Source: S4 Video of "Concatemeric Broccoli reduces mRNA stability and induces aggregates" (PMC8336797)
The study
The authors build tandem arrays of Broccoli, an RNA aptamer that makes a small dye (DFHBI or a derivative) fluoresce green when bound, place them behind the mCherry coding sequence in an mRNA, and test how array length affects the RNA and whether the tag is usable for imaging RNA in living mammalian cells.

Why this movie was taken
It is one of a set comparing frame rates for live imaging. Human 293T cells transfected with mCherry-32x Broccoli (32 dye-binding sites) were filmed by spinning disk microscopy, 100 ms per frame, one frame every 7 s; a companion movie uses consecutive 100 ms frames. A single green panel is seen, taken to be the Broccoli channel (488 nm); mCherry is not evident. Cellular autofluorescence can also appear in this channel. The methods name PFP-DFHBI as the live-imaging dye. No clock or scale bar is visible; the stated pixel size is 130 nm, so the 1024-pixel field would be about 133 µm wide if not cropped or resized. Distinct frames are repeated in the file.

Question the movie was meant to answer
Where is the green signal in these cells, and how do its intensity and position behave over time when imaged at this interval?

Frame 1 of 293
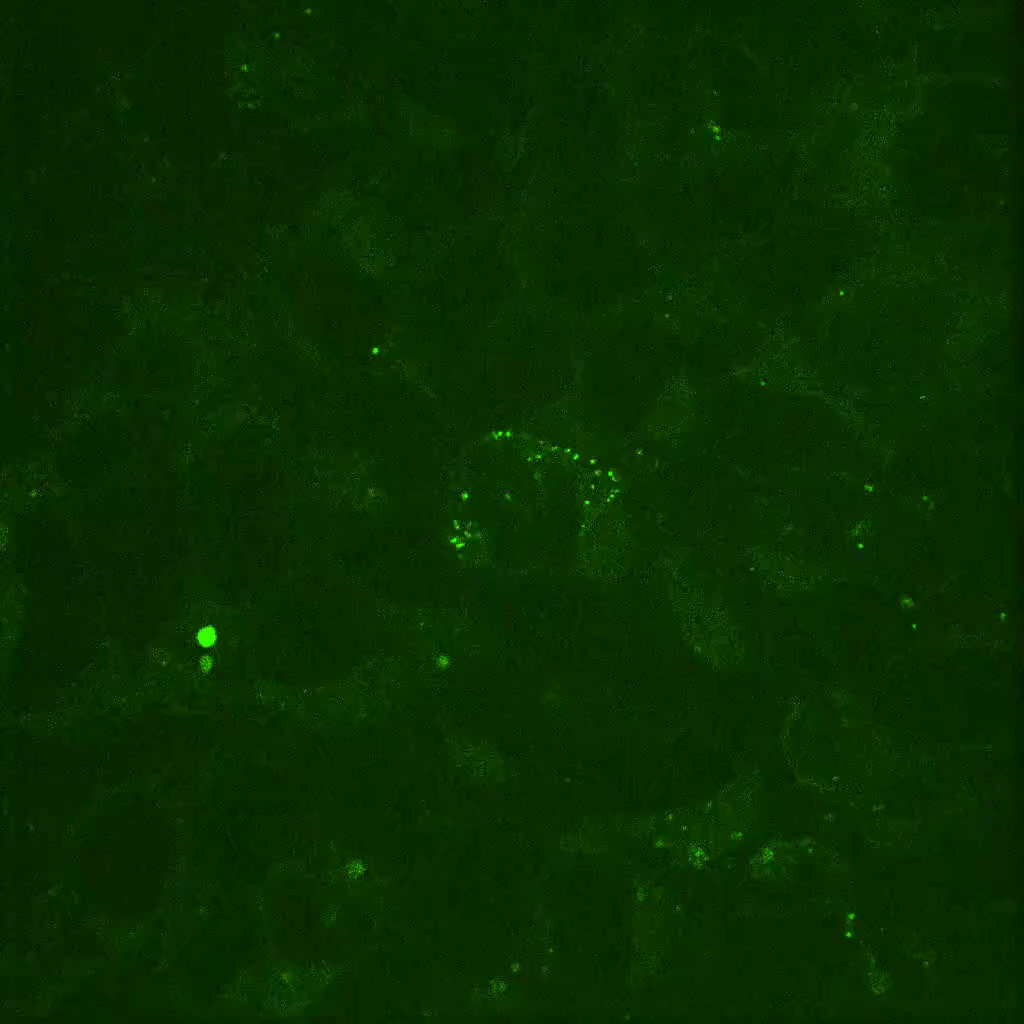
These 293T cells carry a plasmid from which they can transcribe mCherry mRNA ending in 32 Broccoli aptamers. Each aptamer folds around a G-quadruplex that clamps the cell-permeable dye, which is nearly dark when free, so fluorescence should mark folded, dye-loaded RNA. In related aptamers, light isomerizes bound dye, which then leaves and is replaced by fresh dye. A 7 s interval between exposures gives time for that exchange, so the movie tests whether the signal lasts and whether its sources can be followed.

At the start, signal is concentrated in a few compact bodies, while most cells show only a faint haze, probably autofluorescence, unbound dye or sparse RNA. One central cell holds dozens of submicron puncta along an arc and in a cluster, around a dark interior that is probably its nucleus, suggesting that they lie in the cytoplasm. They could be clustered tagged mRNAs, but autofluorescent lysosomes or vesicles that have trapped dye would look similar. Away from it lies a much brighter body, about 2.5 µm wide if the field is uncropped, with a dimmer partner; it is far too large for one mRNA and may be an RNA-rich aggregate, dye precipitate or cell debris. A single frame cannot separate these possibilities.

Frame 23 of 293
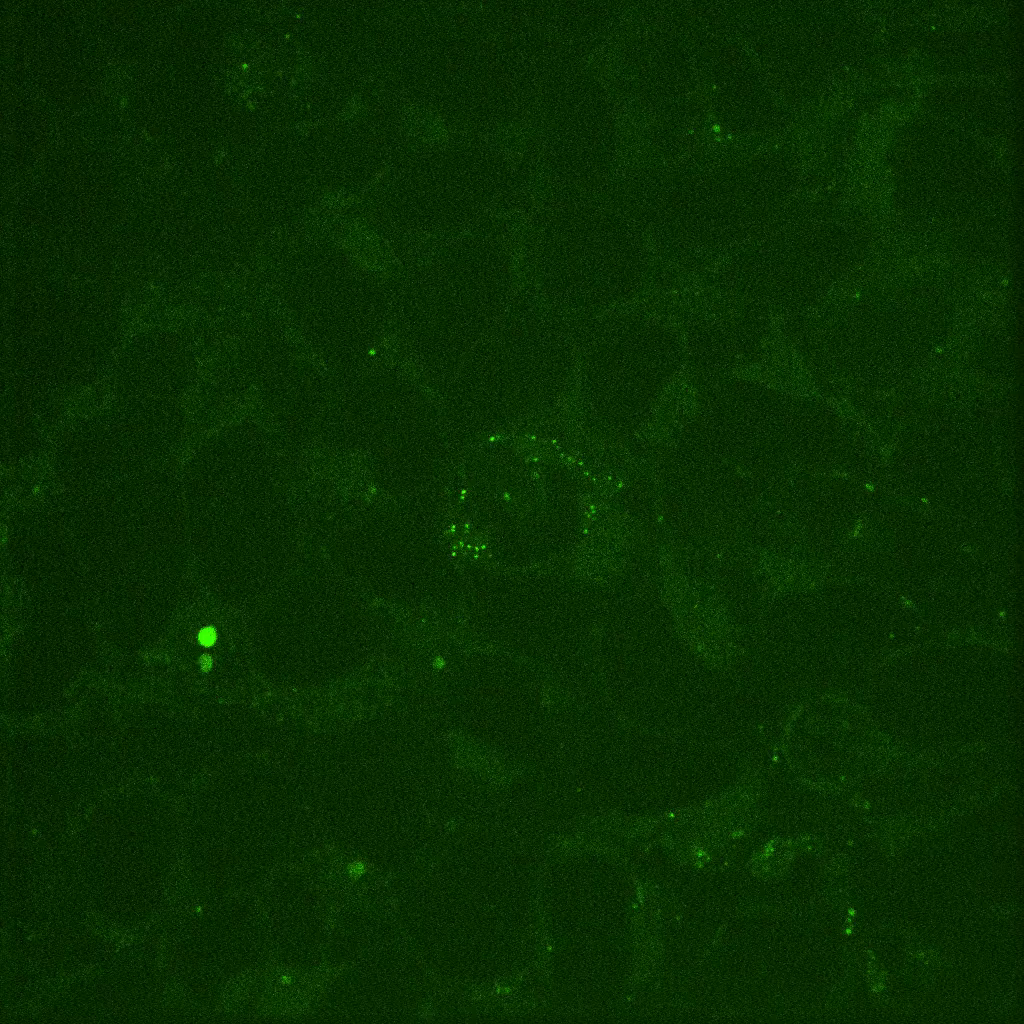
The central cell rearranges its puncta and loses about a quarter of their summed signal within the first half minute. The compact cluster at one side of the presumed nucleus loosens into a group about twice as wide, and puncta at the opposite end of the arc regroup from a triangle toward the cell's corner, then spread back along the arc. These shifts reach a micron or more, but identical neighbours and the 7 s gaps prevent confident matching of individuals. Staying in the same cytoplasmic zone suggests corralled or intermittently transported particles; freely diffusing mRNAs would probably disperse. RNA granules and endosomes or lysosomes both fit.

The dimming is strongest in the arc and the adjoining flank, while most long-lived spots in other cells hold their brightness, so a field-wide focus shift is unlikely. In the companion film of this same cell, exposed without pauses, the puncta lose about half their light in roughly half a second. Light-induced dye loss that the 7 s pauses only partly refill therefore fits best, although some puncta may also have left the optical section.

One dim spot within the dark interior barely moves. It could be a nuclear RNA focus, such as a transcription site, or simply a particle above or below the nucleus. The large body and its partner stay nearly fixed, as expected of an aggregate or debris.

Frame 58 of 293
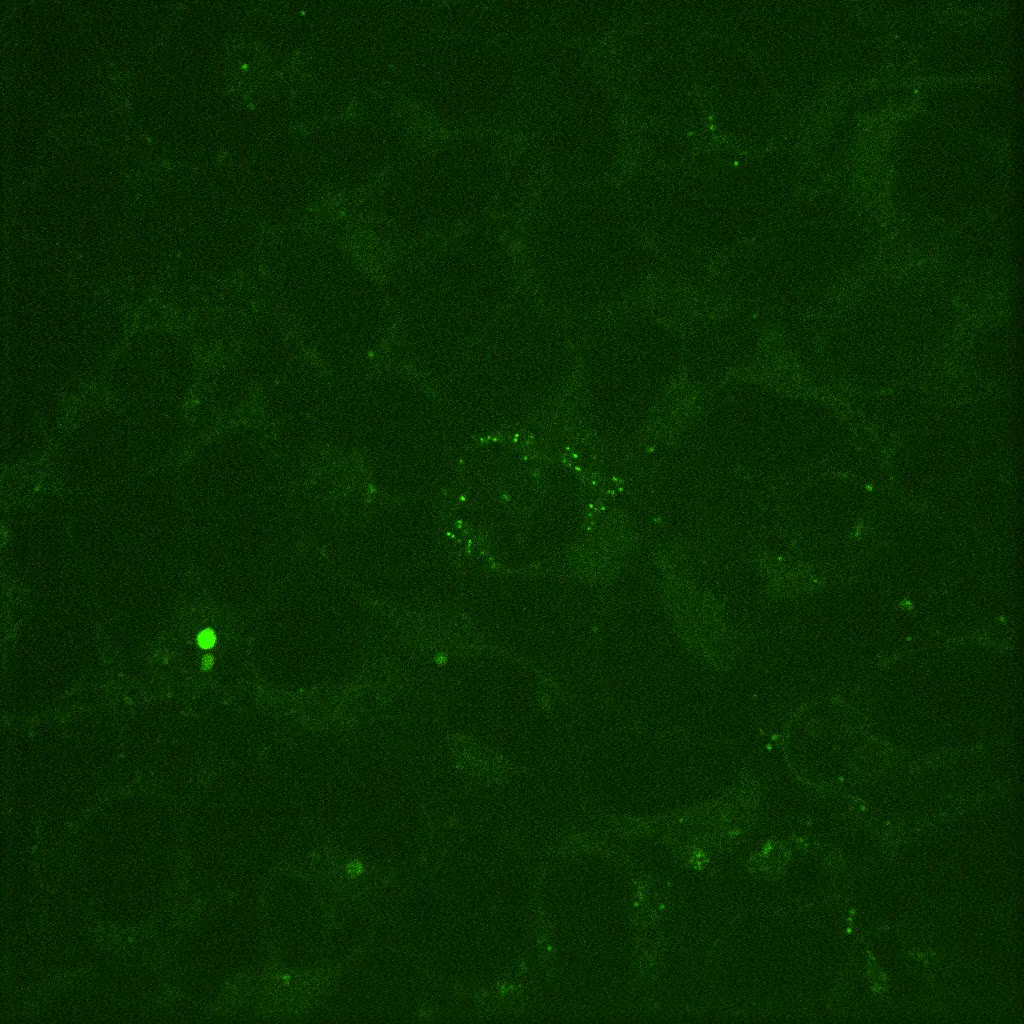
The central cell keeps moving its puncta around the presumed nucleus, and their summed light now holds steady at about three quarters of the opening level. The cluster on one flank thins to a few spots, then fills again and ends strung along the nuclear edge; on the opposite flank, puncta bunch and spread along the arc, which regains most of its earlier signal. An early drop followed by a plateau is what a balance between light-induced dye loss and refilling during the 7 s pauses should give, while movement within the cytoplasm and through the thin optical section explains why the arrangement changes. Confinement to this perinuclear zone still fits endosomes, lysosomes or RNA granules, possibly moved along microtubules, but no single run can be traced.

The dim spot within the dark interior persists nearly in place, as expected of a tethered focus, though its depth is unknown. An isolated bright punctum outside this cell fades late, through defocus or signal loss.

The large body and its partner shift by a few tenths of a micron and the partner changes outline, suggesting a loosely held or soft object.

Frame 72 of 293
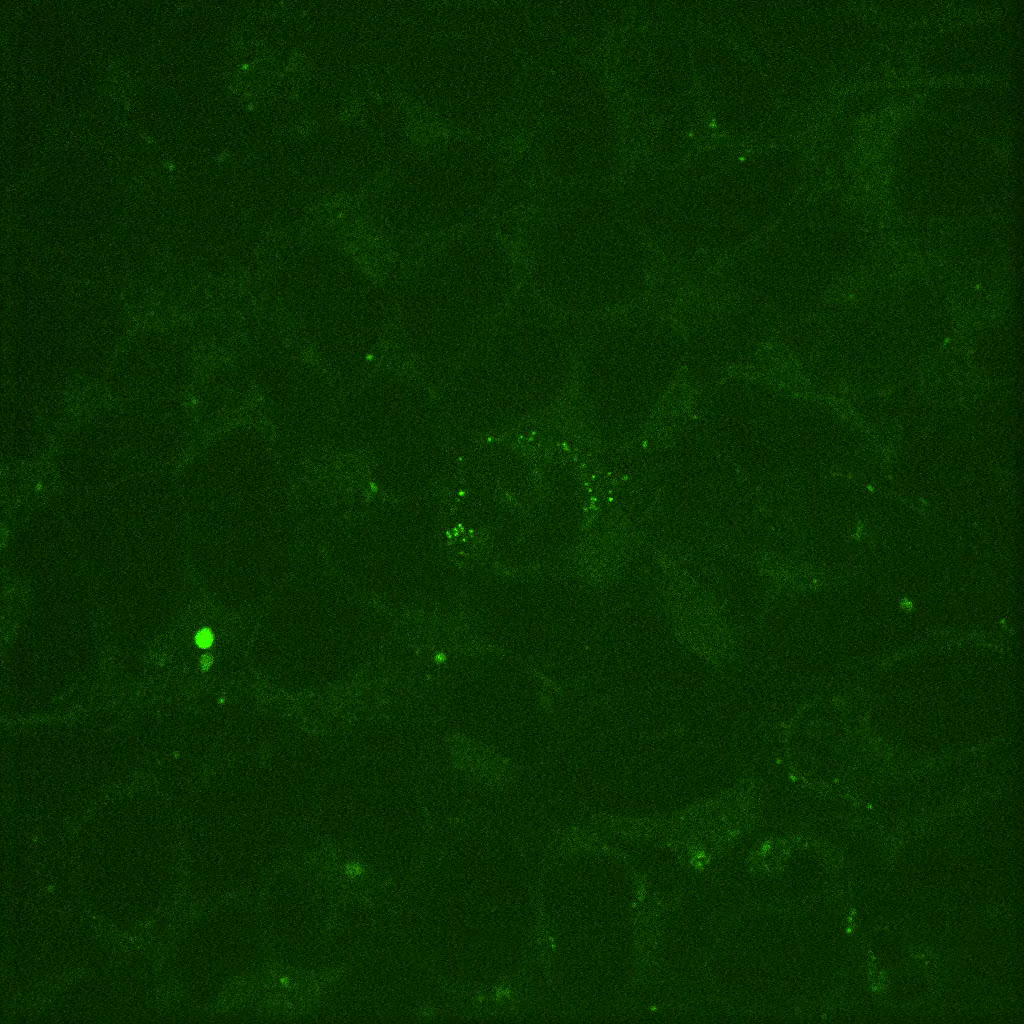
The central cell crowds its puncta on one flank of the presumed nucleus. Those strung along the nuclear edge first leave only a short row and then a compact cluster of about ten, while the arc loses nearly half its signal and the opposite flank stays about as bright and as populated as before. The cluster gains no clear light overall, so it is better explained by spots packing closer together than by new material arriving from the arc. Cytoskeletal transport or crowding of endosomes, lysosomes or RNA granules could pack particles this way, but some strung-out spots may also have left the optical section, so convergence is not proven.

The dim spot in the dark interior persists at first, then nearly disappears. This weakens my reading of it as a stably tethered focus: a particle above or below the nucleus could have moved out of focus, though a nuclear RNA focus could also have dimmed.

Elsewhere, two isolated puncta brighten and one appears near the large body, while other cells' puncta dim. Such opposite changes fit movement in depth better than uniform bleaching, although dye exchange could contribute. The large body and its partner persist with a slight shift.

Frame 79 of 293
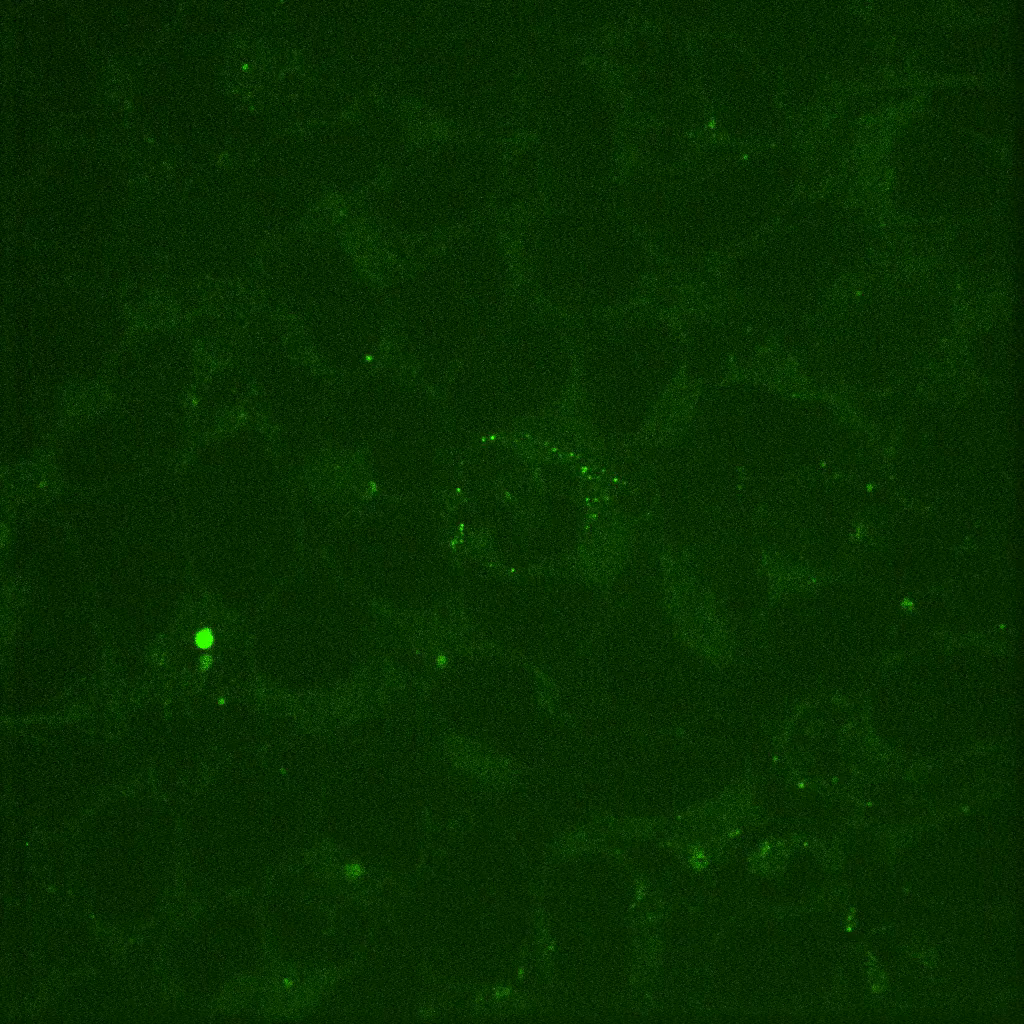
The central cell undoes the packing seen last time. The compact cluster of about ten puncta on one flank of the presumed nucleus thins to roughly half as many, mostly in a short row along the nuclear edge, while the arc becomes a more continuous string. A punctum also appears on the previously sparse far margin. Such quick reversal argues against the cluster being a lasting fusion or aggregate; it fits discrete endosomes, lysosomes or RNA granules that crowd transiently and then move on, or leave the optical section. Their routes cannot be traced.

The faint patch in the dark interior is visible again at about the same place, so its near-disappearance was not a permanent loss. That reopens a tethered nuclear focus without excluding a particle above or below the nucleus.

Elsewhere, the punctum near the large body looks broader while some isolated ones dim, again favouring changes in depth over uniform bleaching. The large body and partner persist.

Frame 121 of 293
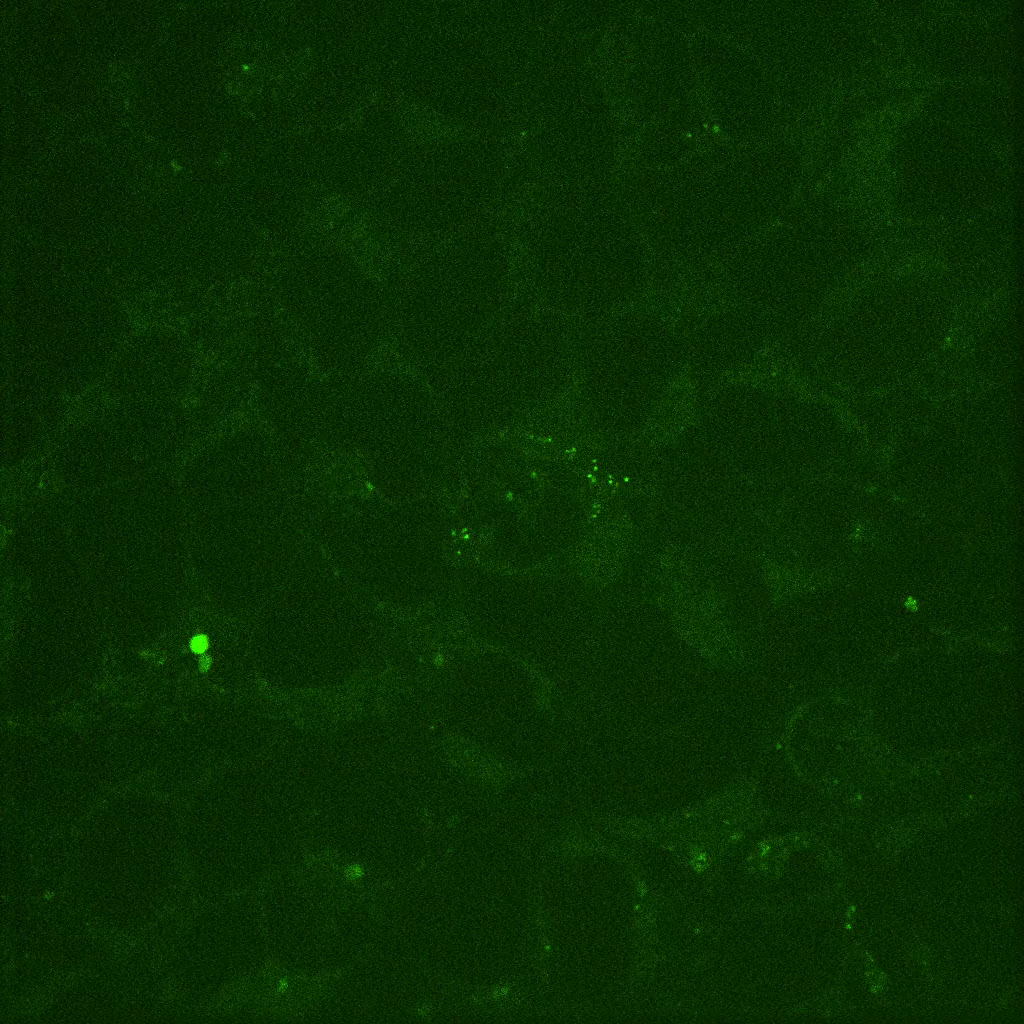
The central cell keeps redistributing its puncta around the presumed nucleus without moving them elsewhere. On one flank, a bunch spreads into a string of about ten, then leaves a small cluster; on the opposite flank, a sparse row refills toward the cell's corner, while the arc brightens and fades more than once. The cell's summed signal drops to about half its opening level midway, then rises by nearly half within two views and sags again. Such recovery rules out simple cumulative bleaching; it fits movement through the optical section together with dye renewal, and does not separate RNA granules from endosomes or lysosomes.

The dim spot in the dark interior now stays visible in the same place while the puncta around it rearrange, which strengthens the case for a tethered object, though its depth and identity remain unknown. A second spot nearby, faintly present since the start, brightens two- to threefold by the end without moving, so it is a lasting neighbour coming into focus or brightening rather than a new arrival.

The large body creeps nearly a micron until it almost touches its nearly stationary partner, so field drift cannot explain it; cell motion or loose debris could. The punctum near it fades, through defocus or signal loss.

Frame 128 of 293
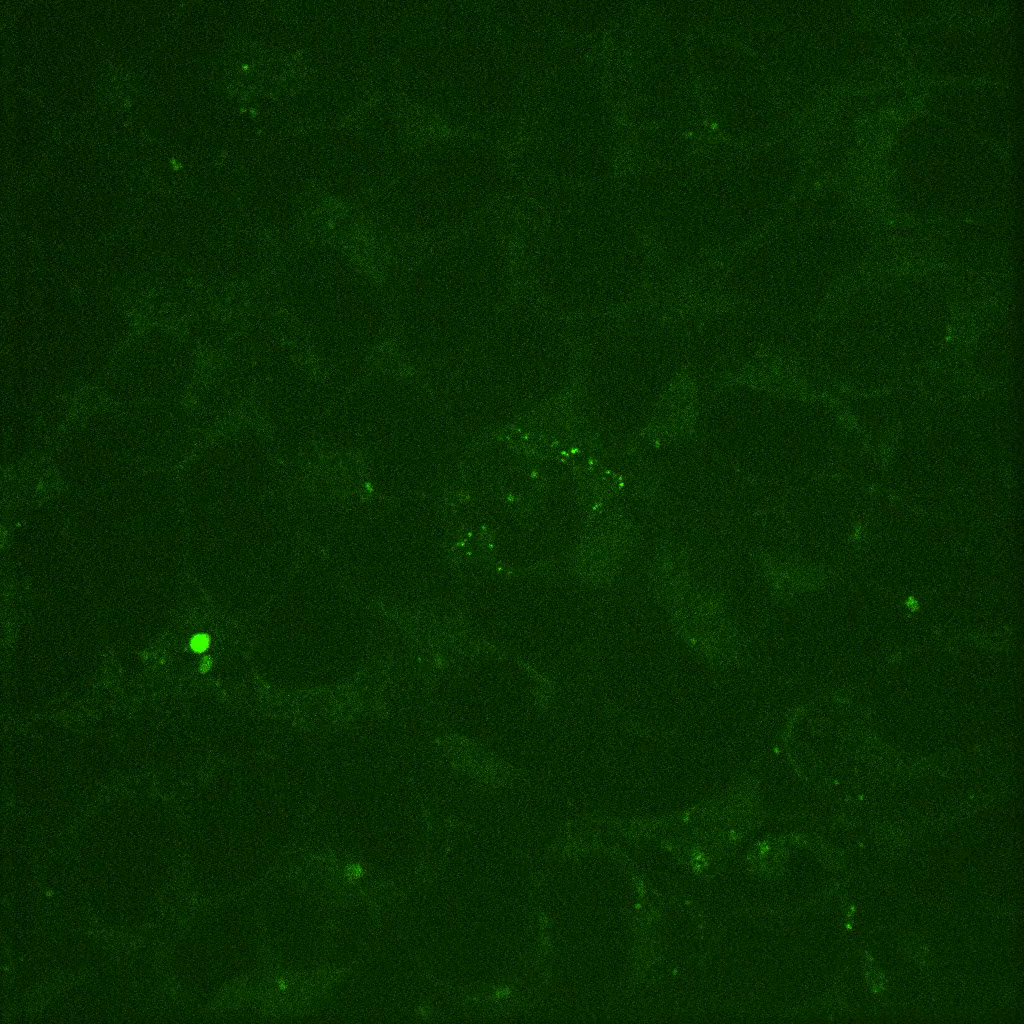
The central cell scatters the tight group of about five puncta on one flank of the presumed nucleus into six or seven separate spots, spread over roughly twice the distance, with one well along the nuclear margin. On the opposite flank, the bunch near the cell's corner becomes a string along the arc, with a brighter clump partway. The clusters therefore again look like temporary neighbours rather than fused material. Motor-driven shuttling of endosomes, lysosomes or RNA granules would fit, though some spots may have entered from other depths.

Both dim spots in the dark interior, including the one that brightened last time, hold their places to within a few tenths of a micron. Two objects this still beside mobile puncta suggest a separate population, and the companion film exposed without pauses supports that: after about 2 s both spots keep 70% or more of their light, when the mobile puncta keep about a tenth. They behave like the long-lived spots of other cells, so slow autofluorescent bodies above or below the nucleus are now likelier than nuclear Broccoli foci.

The large body and its partner show a slight gap again, so their near-contact has not led to merging.

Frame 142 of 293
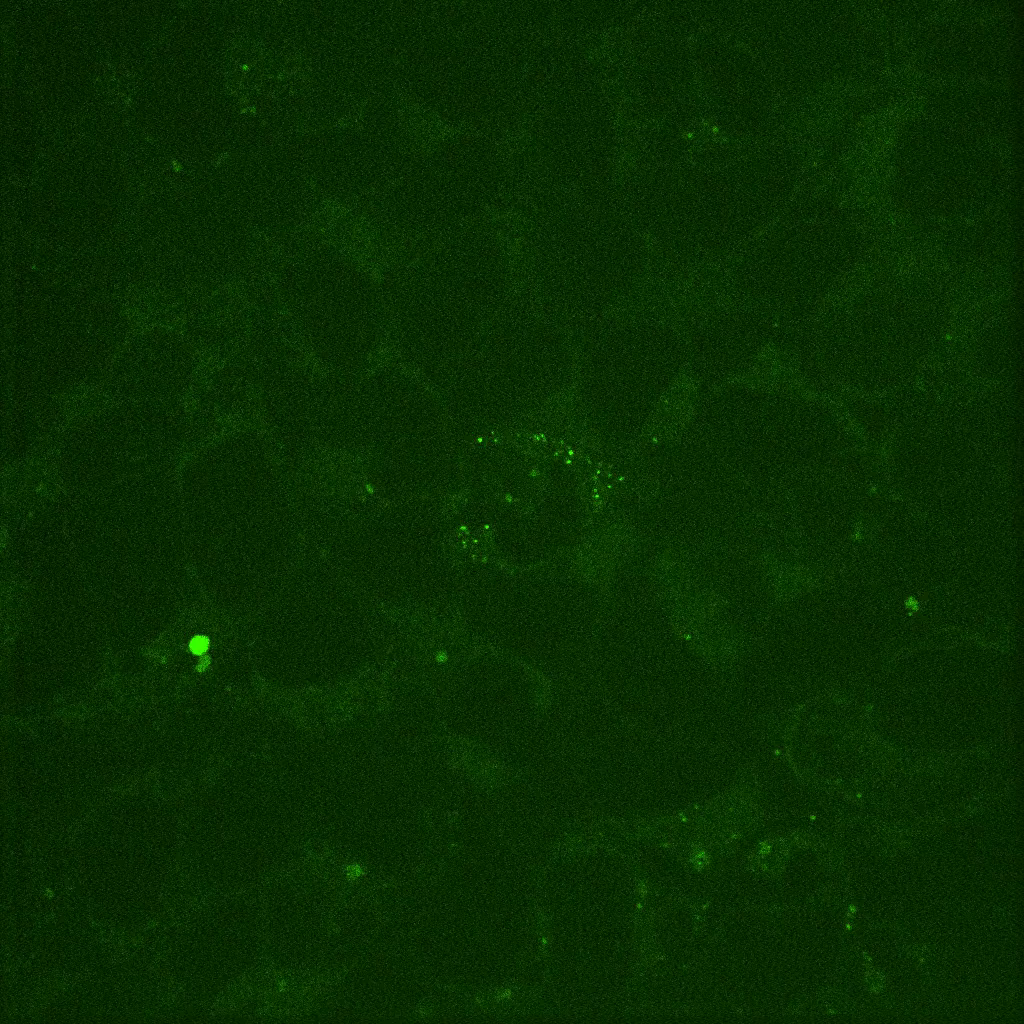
The central cell thins its arc of puncta to a bright pair and a few dim spots, then refills it with more than a dozen, now reaching further around the presumed nucleus and clustering at the cell's corner. On the opposite flank, puncta split into two small groups, then sit in a compact patch as those along the nuclear edge disappear. The arc's recovery again argues against cumulative bleaching. Because the spots return in a new arrangement, movement within the cytoplasm and through the optical section must contribute, with dye rebinding perhaps adding to it, and either RNA granules or endosomes and lysosomes would fit.

Both dim spots in the dark interior keep their positions and spacing throughout, so they still look tethered or at rest, without proving they are nuclear RNA.

Below this cell, a faint body about a micron wide that had nearly faded away brightens again almost to its opening level, probably by returning into focus. The large body's partner bends into two lobes and touches it again without visibly merging, supporting a soft, deformable object rather than a rigid dye crystal.

